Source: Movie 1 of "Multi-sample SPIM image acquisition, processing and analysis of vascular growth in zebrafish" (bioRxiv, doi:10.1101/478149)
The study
The authors mount up to five live zebrafish embryos in plastic (FEP) tubes, image them together over days, and segment the vessels to measure vascular volume.

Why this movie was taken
To check data quality and give an overview of the developing vasculature. Embryos are in the low-pigment casper background and immobilised with α-bungarotoxin RNA. Cyan is Tg(kdrl:EGFP), marking vascular endothelium (vessel walls); magenta is Tg(GATA1a:dsRed), marking red blood cells. Each row is a stitched maximum intensity projection from one angle. The paper used a dorsal view and two views rotated ±60 degrees from the sagittal plane; row order is not stated. The printed clock runs from 20 to 86 h, probably hours post fertilization, with about 20 min between frames. Scale bar 0.5 mm.

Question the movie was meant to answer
How do the vasculature and the red blood cell signal change across the whole embryo over several days?

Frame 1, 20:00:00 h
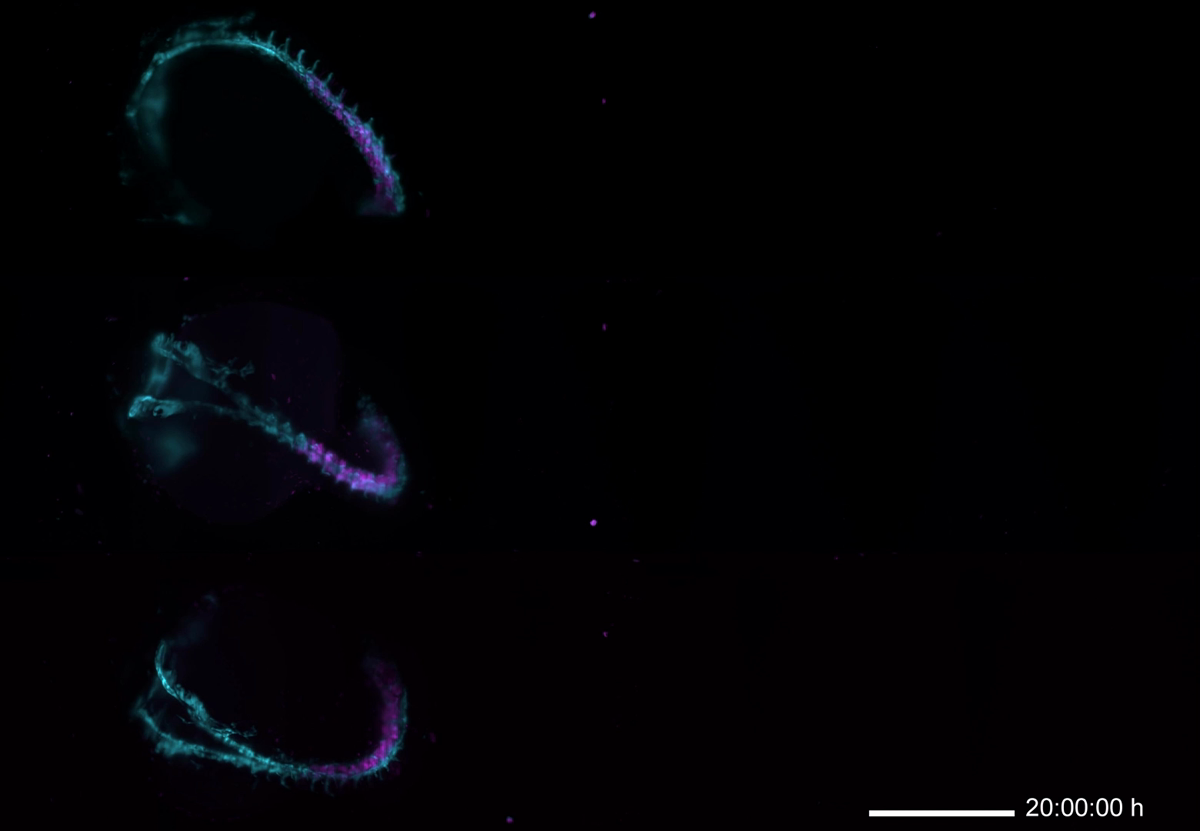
The embryo is laying down its first circulatory loop: endothelial cells, reported by kdrl:EGFP, form the vessel walls, while gata1-expressing erythroid cells, reported by dsRed, supply the blood. In zebrafish, angioblasts from the lateral mesoderm gather at the midline and assemble the dorsal aorta and cardinal vein. Vegf then drives sprouts from the aorta between the somites. Primitive red cells arise in the intermediate cell mass, close to the forming vein, and enter circulation at around 24 hpf, once the heart drives flow. The movie asks how this network expands and fills with blood over nearly three days.

At 20 h the embryo still curls around its yolk, and the axial endothelium already runs along the trunk as a continuous cord. Short, regularly spaced sprouts rise from its dorsal side, so intersegmental angiogenesis has begun, but no connected upper vessel is evident. Toward the head the endothelium splits into paired tracts joined near the front, with little branching yet. The red cells are packed along the posterior trunk and tail, with almost no signal in the head or over the yolk. That confinement fits an intermediate cell mass before circulation, although one frame cannot show flow, and the projection cannot show whether the cords have opened lumens.

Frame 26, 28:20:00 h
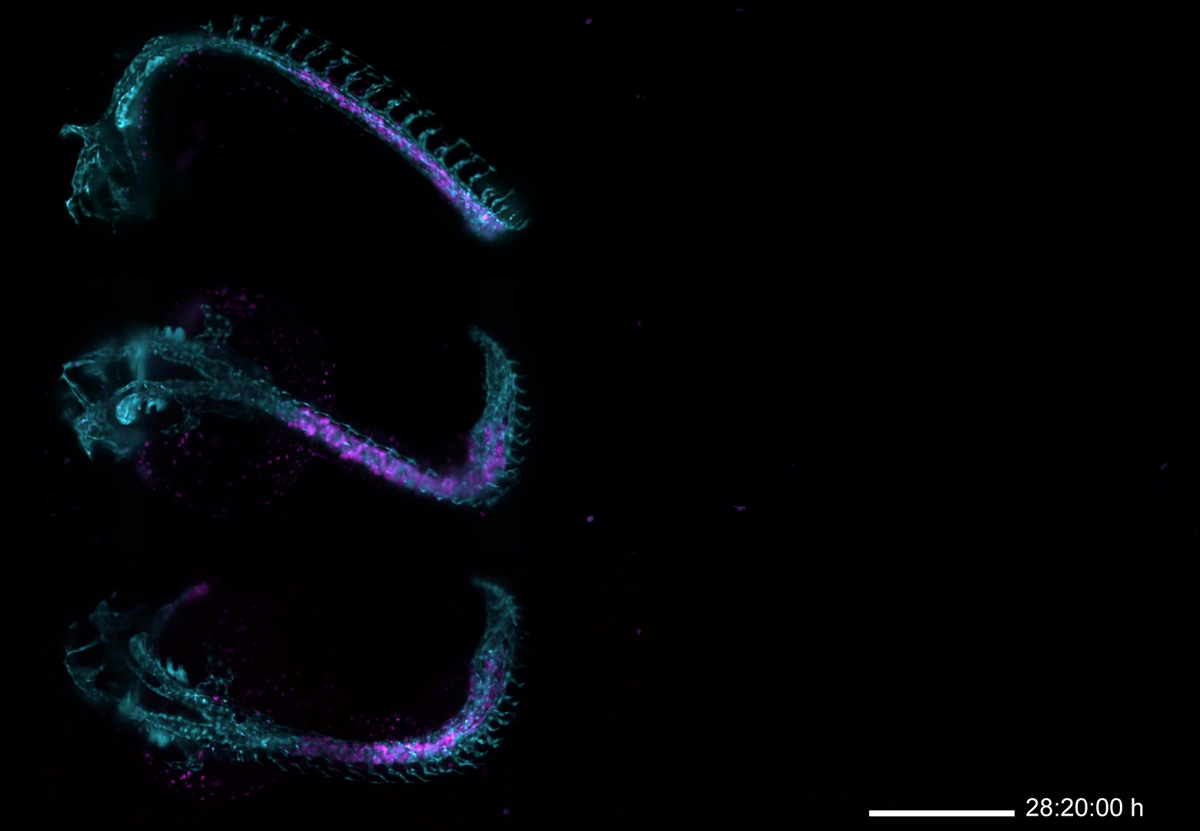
The embryo is sprouting its second set of vessels while the first red cells begin to leave their birthplace. The intersegmental sprouts lengthen steadily. By 28 h the mid-trunk sprouts are tall, with forked tips reaching toward or touching their neighbours, so the dorsal longitudinal vessel is starting to form there; those near the tail tip remain short. This broadly follows the head-to-tail order of somite maturation. Endothelium also extends into the lengthening tail as a broad meshwork, probably the early caudal vein plexus, and the head gains a branched network.

In front of the yolk, an endothelial tube extends from the head tracts from about 25 h, probably the endocardial heart tube, and a diffuse gata1:dsRed patch collects at its yolk end by 28 h. Two kinds of dsRed cell lie over the yolk. Those on the posterior yolk and beside the trunk, faint from about 21 to 23 h, mostly keep their places between frames, so they are probably resident cells with reporter activity or autofluorescence. From about 27 h, clusters at both anterior flanks change position in every frame, which fits erythroid cells drifting toward the heart inlet. Most erythroid cells still pack the trunk axis and the sprouts look empty of them, so circulation is probably just starting.

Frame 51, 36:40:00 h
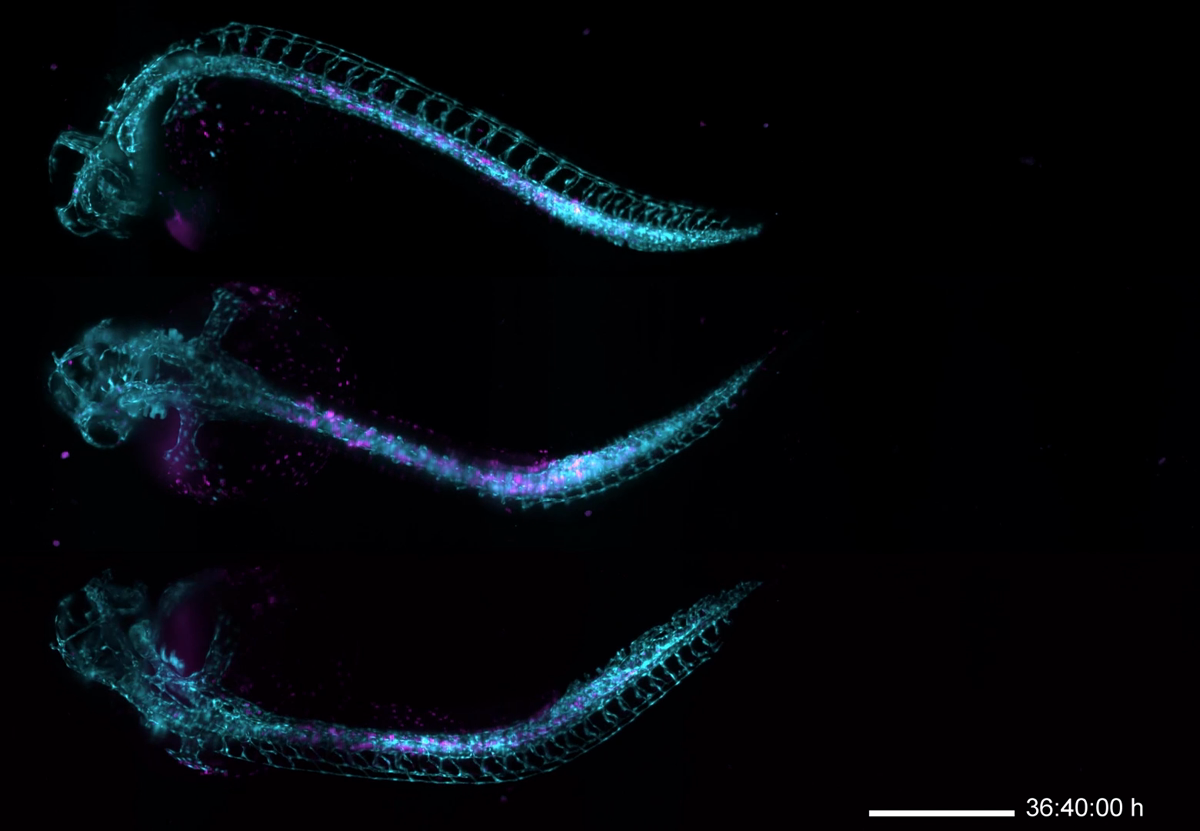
The embryo is joining its separate sprouts into a second longitudinal channel while red cells shift from the trunk to the yolk. Fusion of neighbouring intersegmental tips begins in the middle of the trunk. The dorsal longitudinal vessel is continuous along most of the trunk by about 30 to 31 h, the foremost sprouts join at about 32 to 33 h, and the vessel nears the tail tip by 36:40. Each joined sprout can then become part of a flow path once its lumen opens, but the sprouts still look largely empty of red cells. The tail uncurls and lengthens, and its ventral endothelium forms a dense meshwork, strengthening the caudal plexus reading.

On both sides of the anterior yolk, endothelium extends outward as broad tracts, probably the common cardinal veins that return blood to the heart. The diffuse gata1:dsRed pool at the heart inlet grows large beside them from about 31 h, as the trunk signal thins and breaks up. Cells near these tracts change position from frame to frame, which fits blood draining toward the inlet. Pooling suggests that they arrive faster than the heart clears them, though individual paths cannot be followed. Much of the remaining trunk signal hardly moves over 40 min, so many erythroid cells are probably still held at their birthplace.

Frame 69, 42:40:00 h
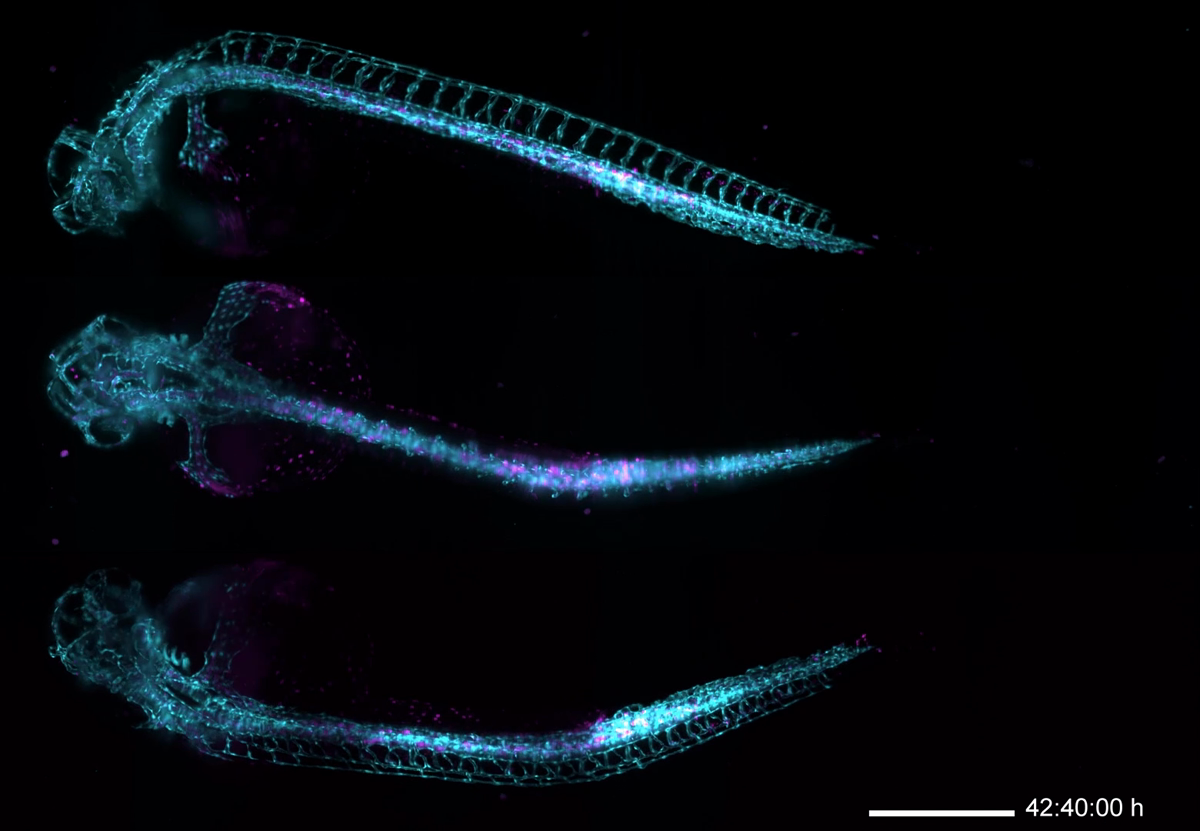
The embryo is enlarging its venous return and extending its vessel ladder into the tail. The common cardinal vein endothelium beside the anterior yolk broadens, one side becoming a fan-shaped sheet, and gata1:dsRed cells stream off its lower edge across the bare yolk toward the heart. In other work this vein widens as endothelial cells spread around blood already flowing over the yolk, which fits the arrangement here. The compact red cell pool near the heart inlet fades and spreads back over the yolk by about 39 to 40 h, probably because cells are cleared or redistributed as the inflow path changes. By about 41 to 42 h, dsRed spots that change place in every frame also appear in the head, so some red cells have probably begun to circulate there.

The tail straightens and lengthens steadily. Its intersegmental vessels grow taller, and the dorsal longitudinal vessel follows them toward the tip. The trunk's red cell signal thins further, but cells remain concentrated at the trunk–tail junction, over the bright caudal plexus endothelium, as patches on the axial endothelium. By the end of the interval these patches change little between frames, which fits cells left or held there better than passing blood. The intersegmental vessels still carry little red cell signal. From about 40 h, faint dsRed spots appear between them in the anterior tail, off the vessels.

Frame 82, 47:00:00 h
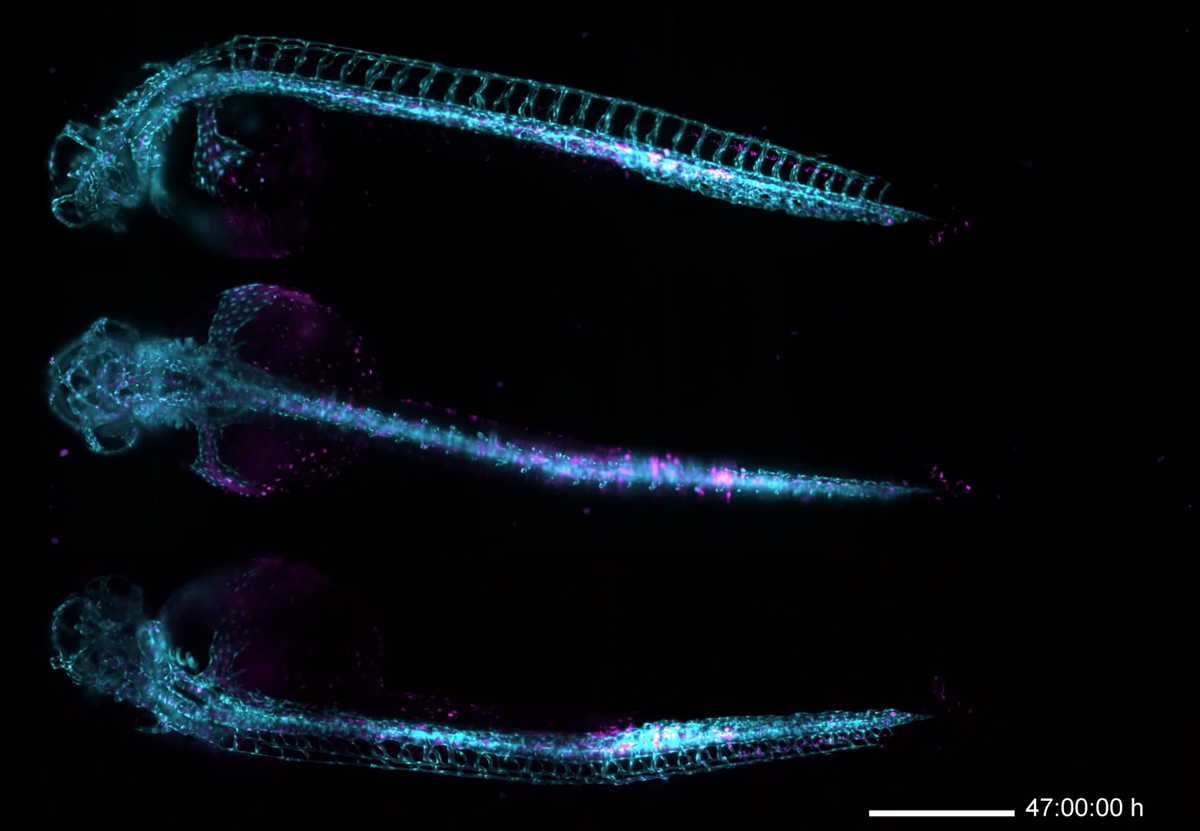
The embryo is lengthening its tail and carrying its vessels along with it, while red cells run through the inflow veins. Over about 4 h the tip advances by roughly 0.2 mm, and the bend at the trunk–tail junction opens, so straightening explains part of the advance. The intersegmental vessels and dorsal longitudinal vessel keep pace, while the caudal plexus remains a dense ventral meshwork. In the common cardinal veins, gata1:dsRed cells now lie between the endothelial walls and continue as short streaks over the yolk. They rearrange in every frame, which fits moving blood rather than cells parked at the margin.

The red cell signal thins further along the trunk, yet patches persist at the trunk–tail junction and still match themselves an hour later, so they are probably cells held in place. The dsRed spots between the intersegmental vessels of the anterior tail grow clearer and more numerous, and keep their places relative to the vessels. At the tail tip, a few spots beyond the endothelium become a cluster from about 45:40, and these rearrange within 20 min, so they are probably a different, motile or loose population. Neither group follows a visible vessel, so they may be reporter activity in other cells, autofluorescence or, at the tip, escaped red cells. Rising dsRed here therefore need not mean that the intersegmental vessels are filling with blood.

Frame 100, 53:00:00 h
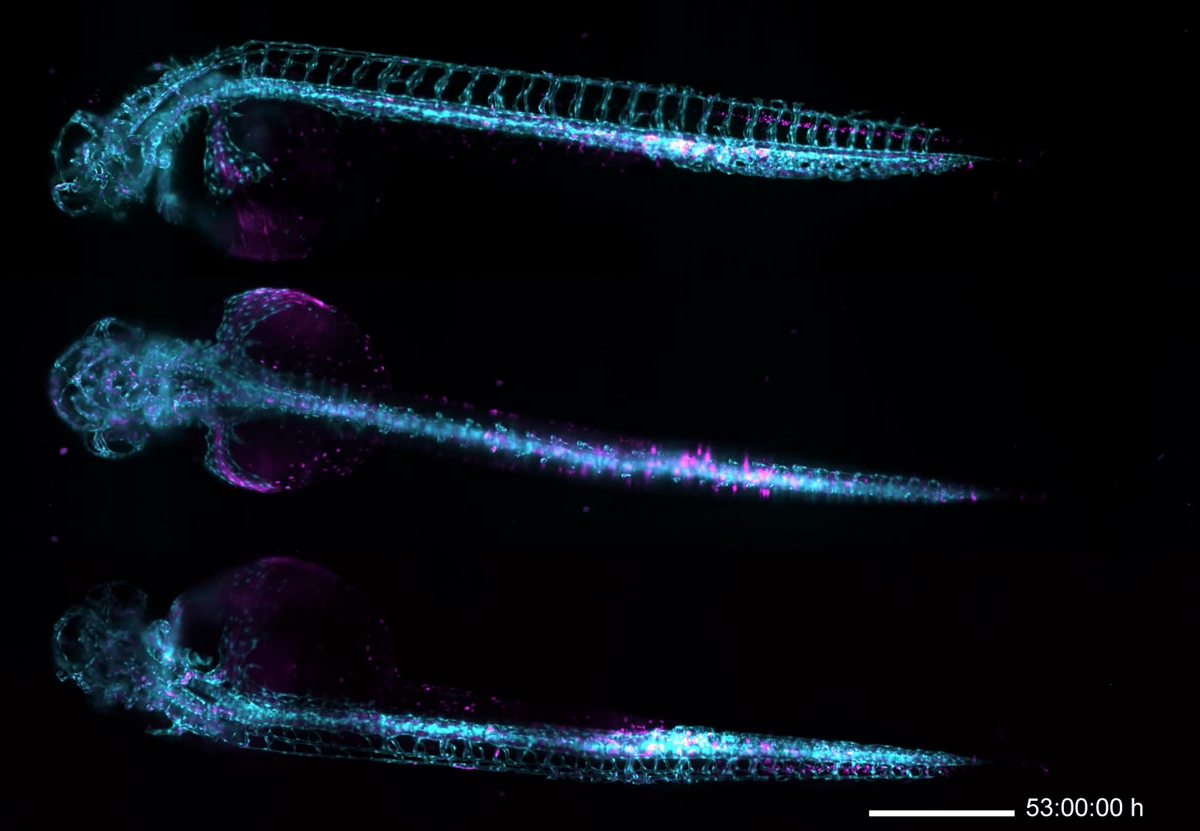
The embryo is nearing a straight body axis while its circulation becomes fuller. The tail tip advances only about 0.2 mm in 6 h, slower than before, as the bend at the trunk–tail junction nearly flattens. Intersegmental vessels and the dorsal longitudinal vessel extend with it, so the vascular pattern is being extended rather than rebuilt. The caudal plexus stays a perforated ventral meshwork, with the axial endothelium above it now more distinct.

From about 48 h gata1:dsRed strengthens inside both common cardinal veins and continues as parallel streaks over the yolk toward the heart, as expected of flowing blood; from above, each vein is seen edge-on, which exaggerates its outer margin. More dsRed spots come and go among the head vessels. At about 52 to 53 h, the first short dsRed stretches appear in the axial vessels and the dorsal longitudinal vessel of the trunk, so a few red cells are reaching the ladder. Patches at the trunk–tail junction remain in place. A short endothelial spur sprouts just behind the common cardinal vein from about 50 h, probably the first pectoral fin vessel.

The dsRed spots between the tail's intersegmental vessels become a longer row toward the tip, still off the vessels. That regular, stable arrangement weakens the escaped-blood reading and favours resident cells with reporter activity or autofluorescence. The tail-tip spots grow sparse.

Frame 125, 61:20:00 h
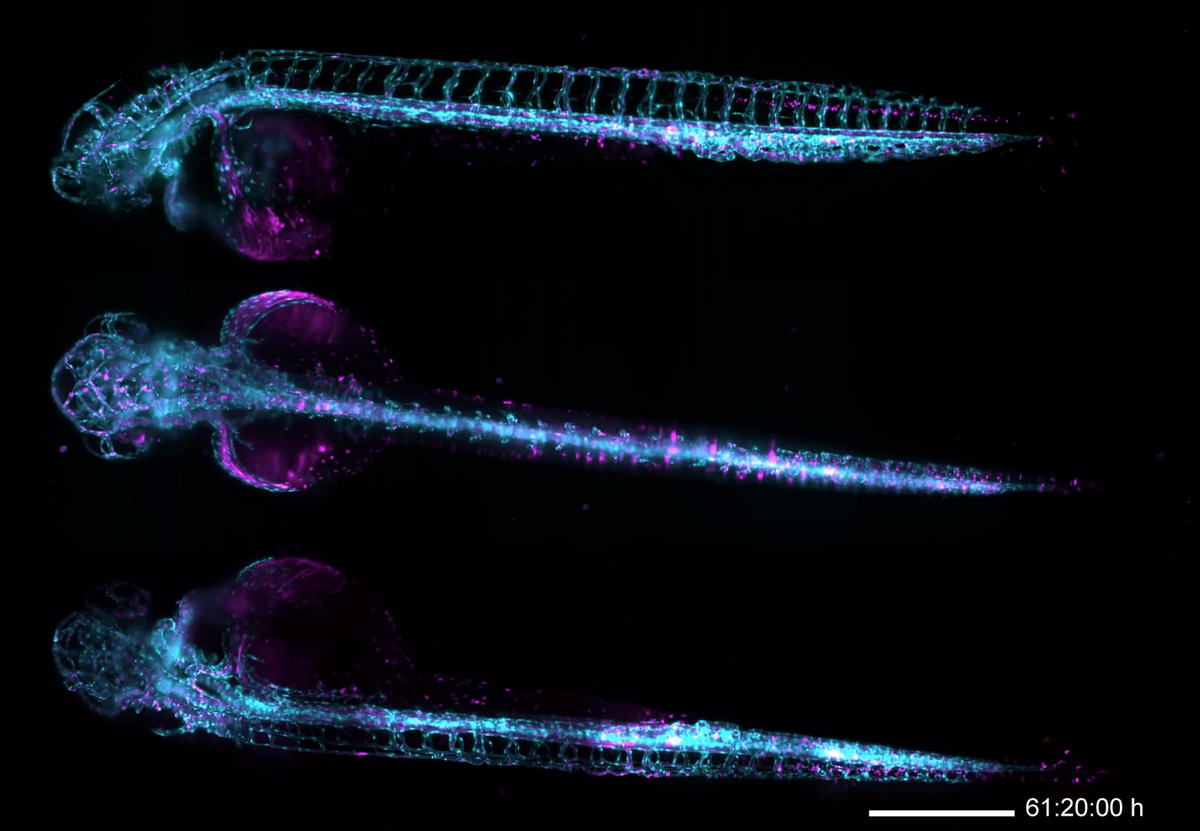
The embryo is extending its blood flow into the tail and the trunk ladder while it remodels the wide venous inflow. From about 55 to 57 h gata1:dsRed lengthens along the trunk's axial vessels, and by about 59 h it forms a thin line along the tail's axial artery. Stretches also appear along the ventral edge of the caudal plexus from about 57 h, so red cells are probably beginning to loop through the tail. Single intersegmental vessels fill from end to end in some frames, first clearly at about 58 h, and look empty in others, while patches appear on the dorsal longitudinal vessel. These vessels are therefore open, but red cells pass intermittently.

In the clearest side view, the fan-shaped common cardinal vein draws in its rear wing and becomes a narrow band by 61 h, while scattered endothelial cells appear further down, over the stream of red cells crossing the yolk. In other work this vein narrows as the inflow route matures, and that is probably starting here. The spur behind it becomes a small hook, supporting a pectoral fin vessel. Long, distinct vessels arch over the brain, and their dsRed spots keep increasing and changing place. The trunk–tail junction patches fade only gradually. The tail tip advances about 0.2 mm in just over 8 h, so elongation slows further.

The dsRed row between the tail's intersegmental vessels stays in place, again favouring resident cells or autofluorescence. Spots beyond the tail-tip endothelium return from about 58:40, so their earlier decline was temporary.

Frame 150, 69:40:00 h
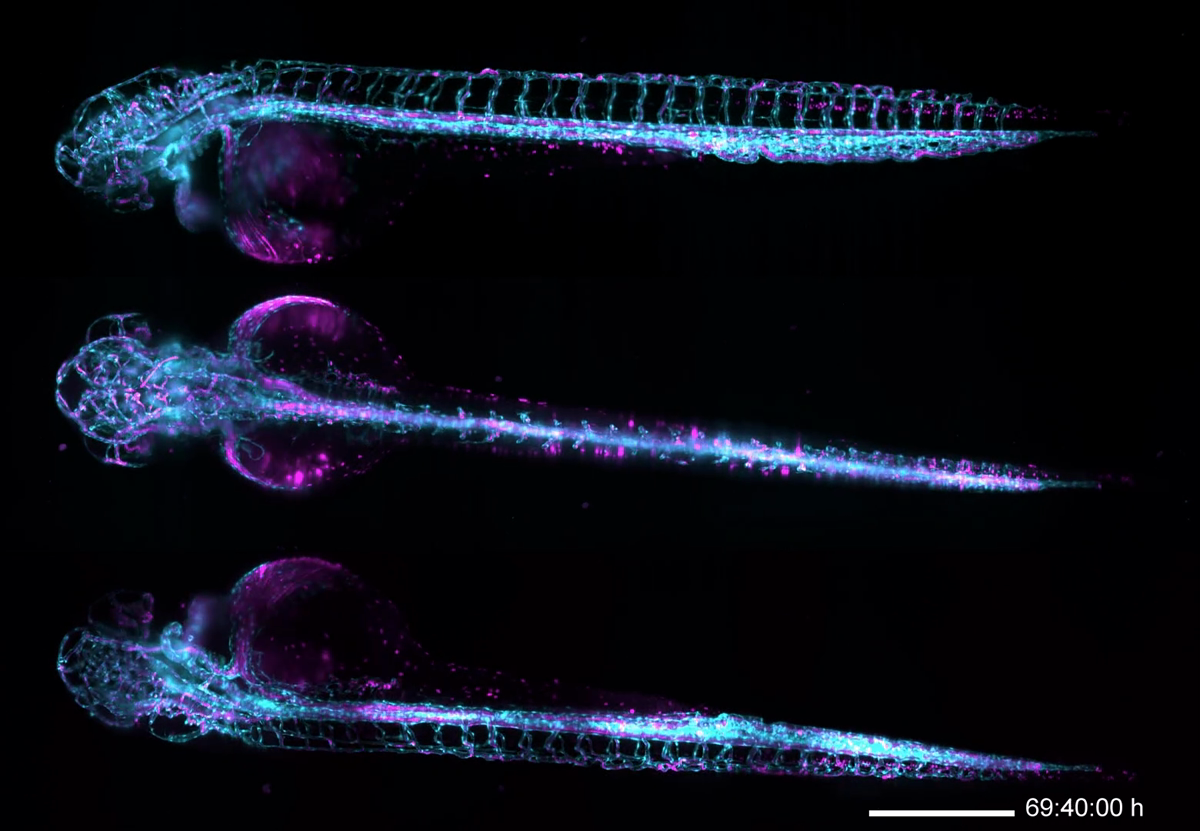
The embryo is now perfusing its network from head to tail while the trunk ladder keeps its layout. From above, the cranial endothelium resolves into a clearer mesh, and gata1:dsRed follows more of its vessels, supporting better perfusion; dsRed also traces vessels of the eye by about 66 h. In the tail, red cells line the axial artery and, from about 65 h, long stretches of the plexus's ventral edge, almost continuously by 69 h. This suggests that return flow is concentrating in a main caudal vein channel. Patches run along the dorsal longitudinal vessel, and different intersegmental vessels fill from end to end at different times, direct evidence that these link the axial and dorsal vessels.

The common cardinal vein endothelium stays narrow at the yolk margin in the clearest side view, supporting lasting remodelling of the inflow. Red cells still spread over the lower yolk as parallel streaks, so blood is probably still crossing it outside a narrow vein. The hook behind the vein grows into an arch by about 69 h, probably the pectoral fin vessel, and a fine mesh spreads over the dorsal yolk, fitting the subintestinal plexus.

The tail's endothelial tip gains nearly 0.2 mm as a thin strand beyond the caudal plexus, which otherwise persists. Many dsRed spots flanking the trunk hold their positions for hours, which fits resident or autofluorescent cells, perhaps remaining xanthophores, better than circulating blood.

